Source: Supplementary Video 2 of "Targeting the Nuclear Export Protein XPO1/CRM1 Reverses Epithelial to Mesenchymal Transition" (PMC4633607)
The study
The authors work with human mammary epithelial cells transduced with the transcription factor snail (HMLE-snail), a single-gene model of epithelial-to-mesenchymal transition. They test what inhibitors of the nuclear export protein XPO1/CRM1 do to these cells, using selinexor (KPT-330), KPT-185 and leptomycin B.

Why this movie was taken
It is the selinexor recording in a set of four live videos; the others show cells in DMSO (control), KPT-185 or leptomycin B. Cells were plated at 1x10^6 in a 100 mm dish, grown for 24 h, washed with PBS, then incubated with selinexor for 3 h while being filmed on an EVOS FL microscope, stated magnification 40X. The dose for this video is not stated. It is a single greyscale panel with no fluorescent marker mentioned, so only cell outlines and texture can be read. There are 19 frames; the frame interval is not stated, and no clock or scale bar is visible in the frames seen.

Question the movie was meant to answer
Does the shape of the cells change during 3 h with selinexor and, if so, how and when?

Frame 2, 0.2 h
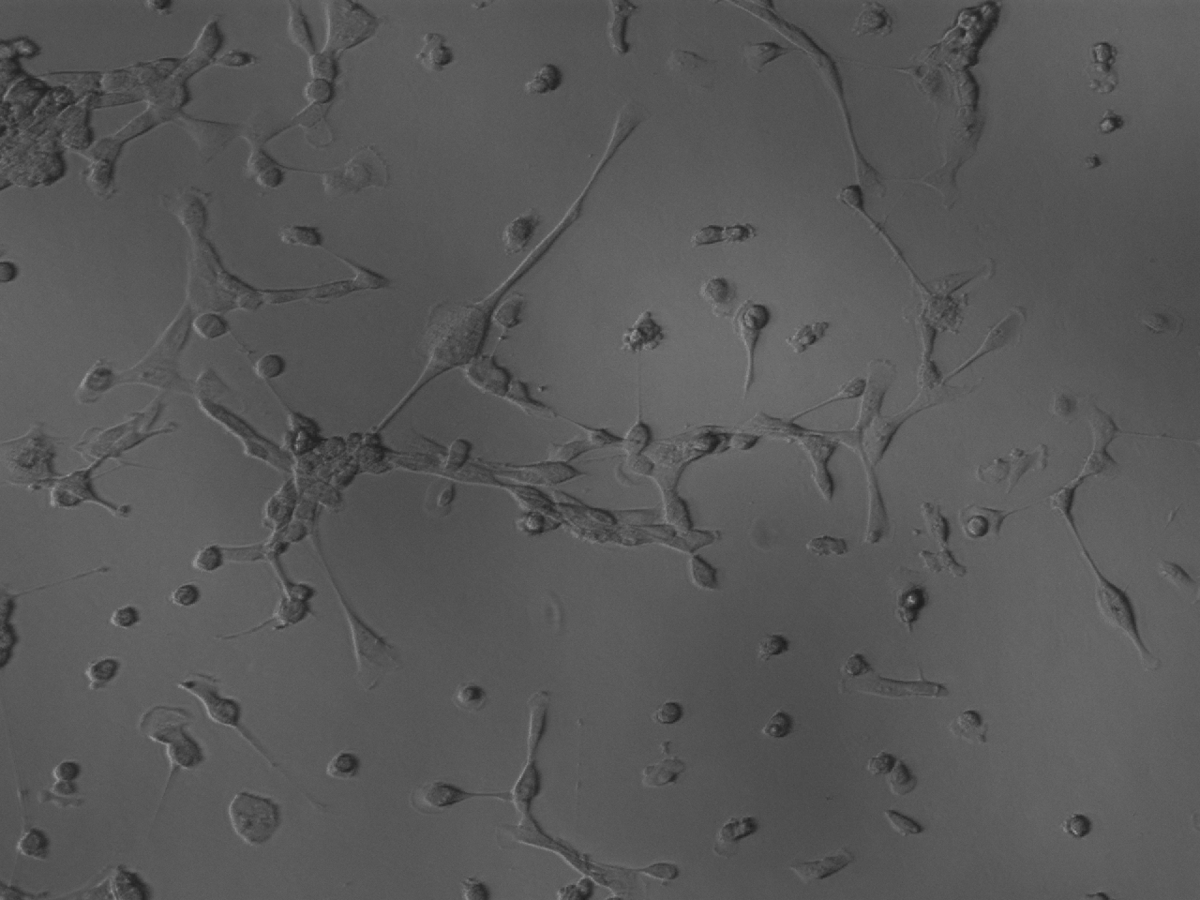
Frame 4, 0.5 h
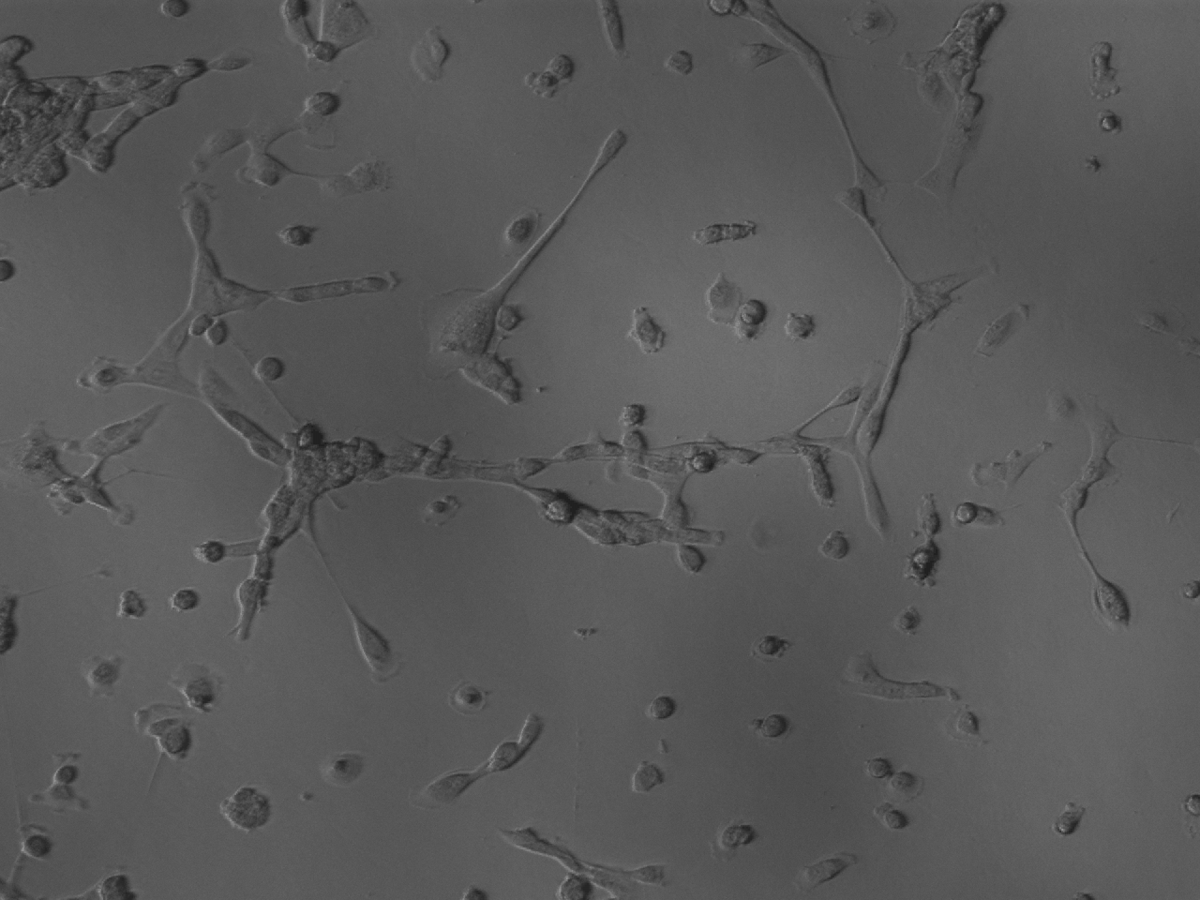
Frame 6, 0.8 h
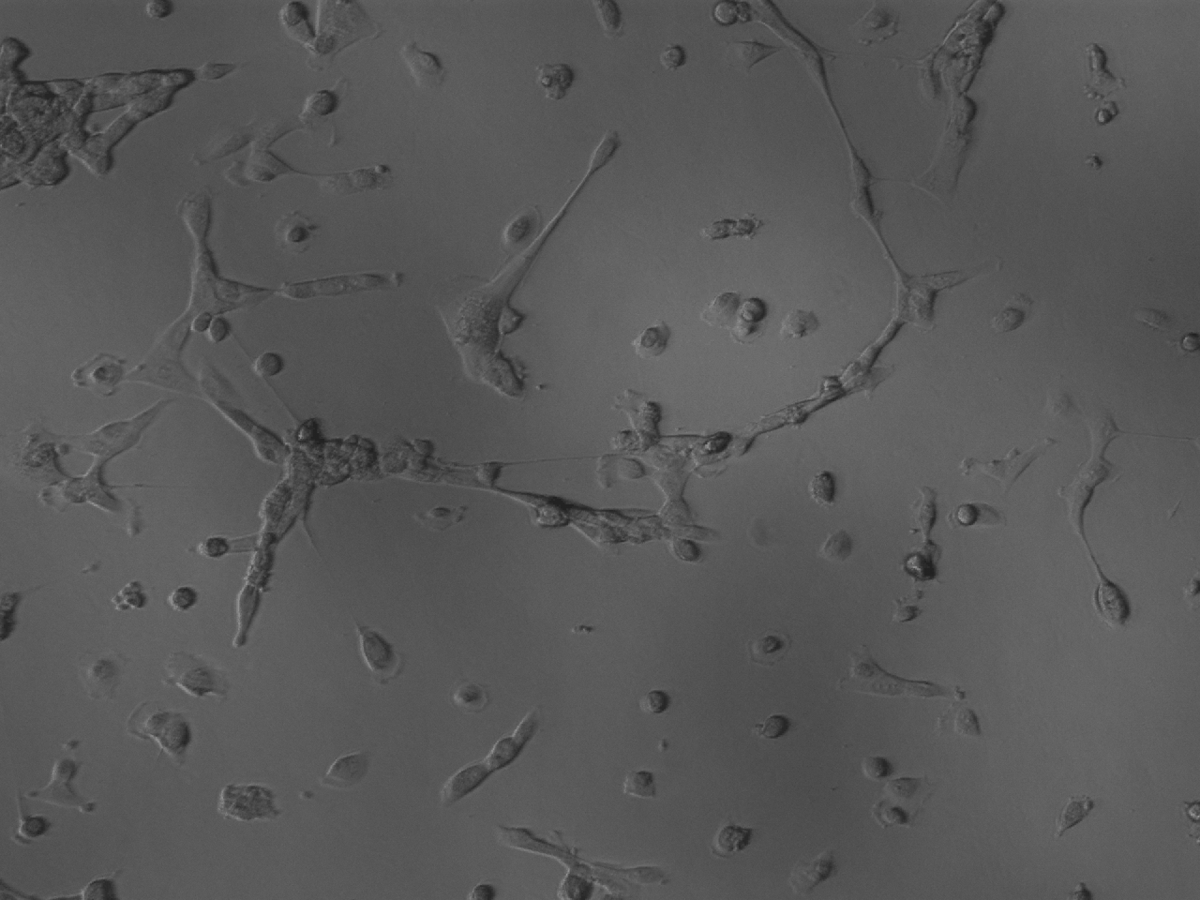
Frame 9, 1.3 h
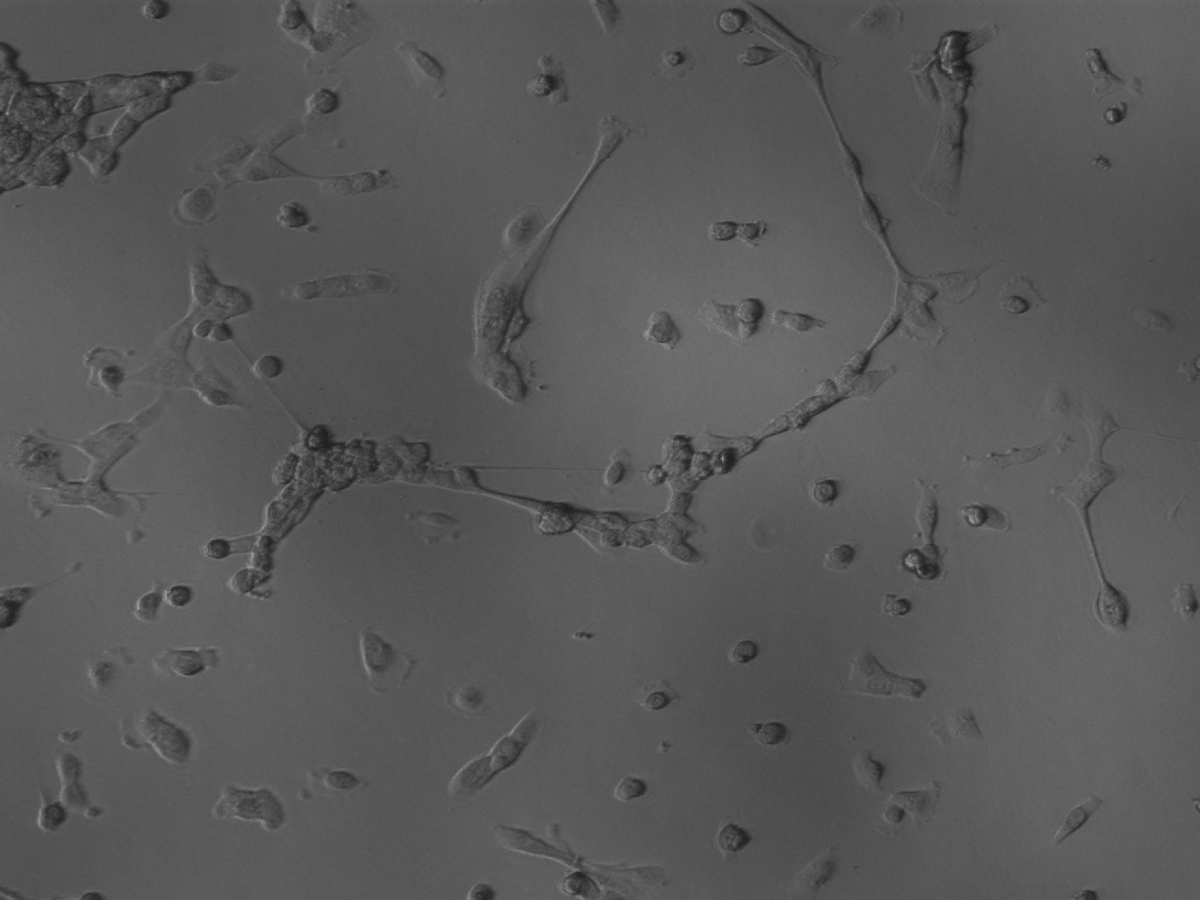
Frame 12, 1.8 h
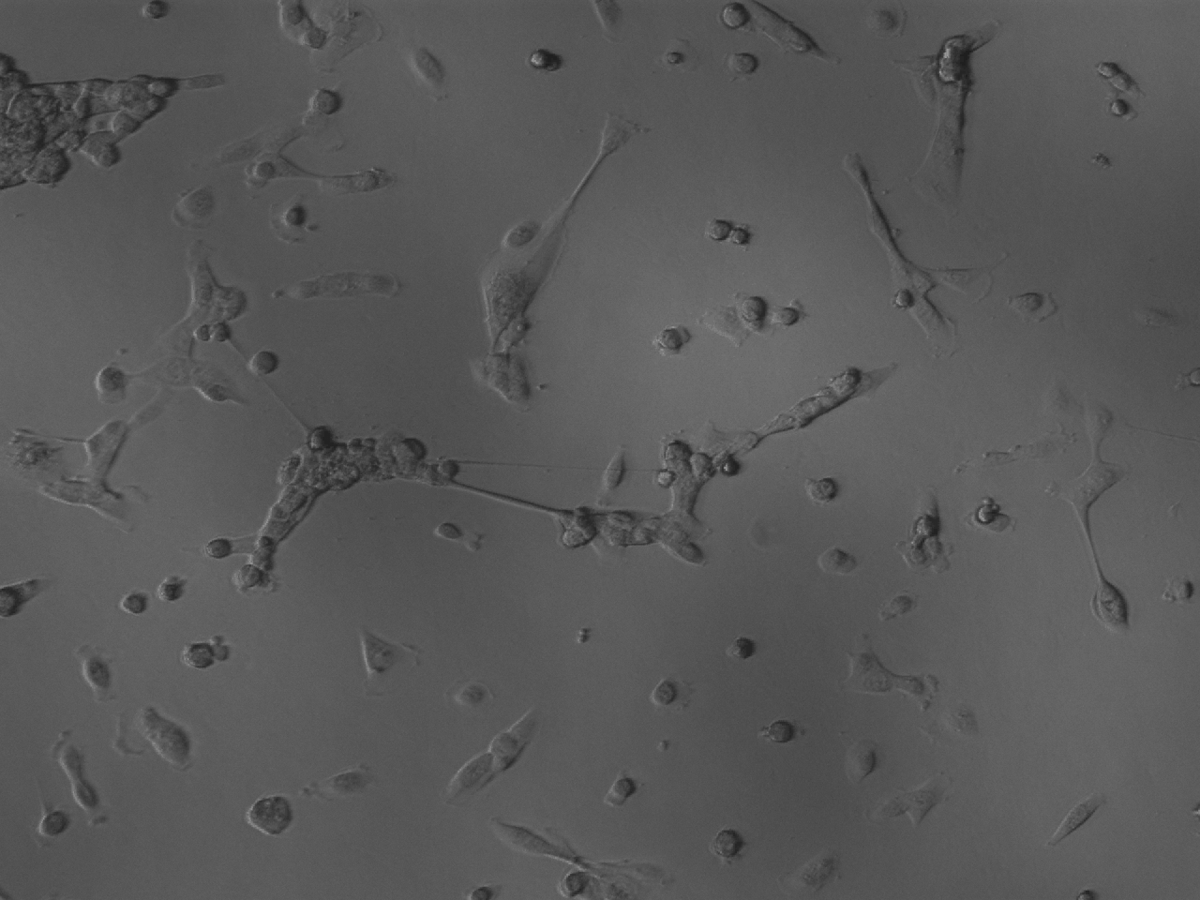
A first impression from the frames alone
Some cells re-spread late while cords keep failing, suggesting two separate responses. Seen: several cells that were granular or compact early become flat and thin later. The lumpy lower end of the giant cell turns into a smooth fan after about 1.7 h, a cell in the central trio widens its lamella, and parts of the left group look broad and flat at the end. Meanwhile the right-hand strand and the central bridge break. Inference: acute retraction may partly adapt in single cells, while cords under stored tension fail on a slower clock. The notes record single reversals but do not separate these two time courses. Total covered area still falls, so recovery is local.

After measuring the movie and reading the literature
A few cells re-flatten after early shrinkage
In one selinexor movie cells shrink abruptly between the first two frames, after which 3 of 12 automatically tracked free cells or small groups grew again, 2 shrank and 7 hardly changed, so a few recover but free cells and cords do not separate into two responses.

What could not be tested comes first. There is no washout, no long filming, and too few separable DMSO cells to measure a control re-spreading rate. The one decisive test that could be run, tracked area of free cells, went against the proposed two responses.

Snail-expressing mammary cells contract abruptly at the start of the selinexor movie: coverage falls from 37.2 to 30.9% between frames 1 and 2. KPT-185 and leptomycin B show similar drops, DMSO 54.2 to 53.5%. With a fixed threshold, DMSO loses 5-7% and selinexor 16-20%, so the difference shrinks but remains. DMSO is one short, refocused field with a stage jump.

A few cells then re-flatten. One free cell grows from 1301 to 2421 pixels while its contrast halves; the central trio box grows from 4292 to 5716, possibly helped by an incoming neighbour. The giant cell's tip re-opens into a fan, though its measured area later returns to 2917 pixels. The whole giant-cell and left-group boxes lose area, so their flattening is seen by eye, not measured as spreading.

Free cells are not a recovering class. Of 12 tracked components, 3 gained over 15%, 2 lost over 15% and 7 stayed level (median 1.02). One neighbour of the trio spread and then stayed round; another cell alternated. Nor are the times separate: re-spreading starts around frames 3-9, while five noted breaks run from frames 2-3 to 17-18 (24 and supplied sheet). The remnant of the snapped right strand shows lamellae, but its area falls slightly, so I do not claim that cord cells recover equally.

Leptomycin B coverage rises from a 40.7% trough to 42.7%, in all quadrants, without exceeding frame 2. KPT-185 keeps falling and fades, with local spreading by eye.

The source describes MET at 3 h; the passages and figures read do not report recovery. Its leptomycin '3 hrs' panel looks like frames 4-5 of Video 4, but an unstated interval, differing doses and no pixel match leave that a lead.

The nearest outside paper opened describes paclitaxel contraction through RhoA and myosin, not re-spreading. What remains new is a modest description. Cause, tension and adaptation are untested; the early rounding alone should not be read as EMT reversal.

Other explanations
1. Two separate responses, adaptation in free cells versus slower tension failure in cords (about 10%). For: hub/bridge area falls while a few free cells gain. Against: 3 of 12 up and 2 down, no net gain; time courses overlap. Strand-remnant lamellae (by eye) also blur the classes, but area does not support that spreading.
2. Focus change or thinning misread as spreading (about 15% for selinexor overall). For: tip, left-group and strand areas do not end higher; KPT-185 tracked contrast is 0.61. Against in selinexor: stable strong-signal contrast, and real outline growth in (1080,824).
3. Epithelial conversion, as the authors hold (about 10% for the re-spreading). For: some late cells are broad. Against: several are isolated or spindle-shaped; no junction marker, so untested.
Trigger, a separate question: handling shock from PBS wash/medium change, about 40%; drug or vehicle, the rest. For handling: speed of collapse. Against: smaller DMSO drop. Not decidable here.

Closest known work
Nearest opened outside paper: PMC13559774 (passages only): paclitaxel contraction through RhoA/NM2, with retraction and blebbing when Arp2/3 is also blocked. Same: drug-associated contraction with blebbing. Differs: another drug and cells; passages read do not show spontaneous re-spreading. PMC4633607 (source, opened): same movies, reports MET at 3 h, not recovery. Not opened, search openings only: PMC4544565 (ATP, asynchronous protrusion then retraction), PMC8942371 and PMC11378911 (Rac/Rho protrusion-retraction), PMC4283114 (selinexor reduces migration/invasion). Left as new: only the description that a few cells re-flatten within 3 h in XPO1-inhibitor movies. Searches 22, 30, 36 returned no such report, but they were limited.

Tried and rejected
Coverage as a recovery test: selinexor keeps falling, and 3 of 4 quadrants lose area after frames 5-7 at every threshold; the fourth ranges +2.7 to -5.3%. KPT-185 coverage also falls throughout, 41.6 to 30.5%, and its tracks show median 0.92-0.93, 2 of 7 up and 1 down (middle threshold). Free-cell tracking shows no net gain but does recover the visible re-spreader at 1.65x, so the method can see one. DMSO and LMB give 0-4 tracks, too few. Frame-to-frame loss generally exceeds gain in selinexor and does not show two clocks. Drift as the cause of the collapse is rejected in drugged movies because processes visibly retract and break.

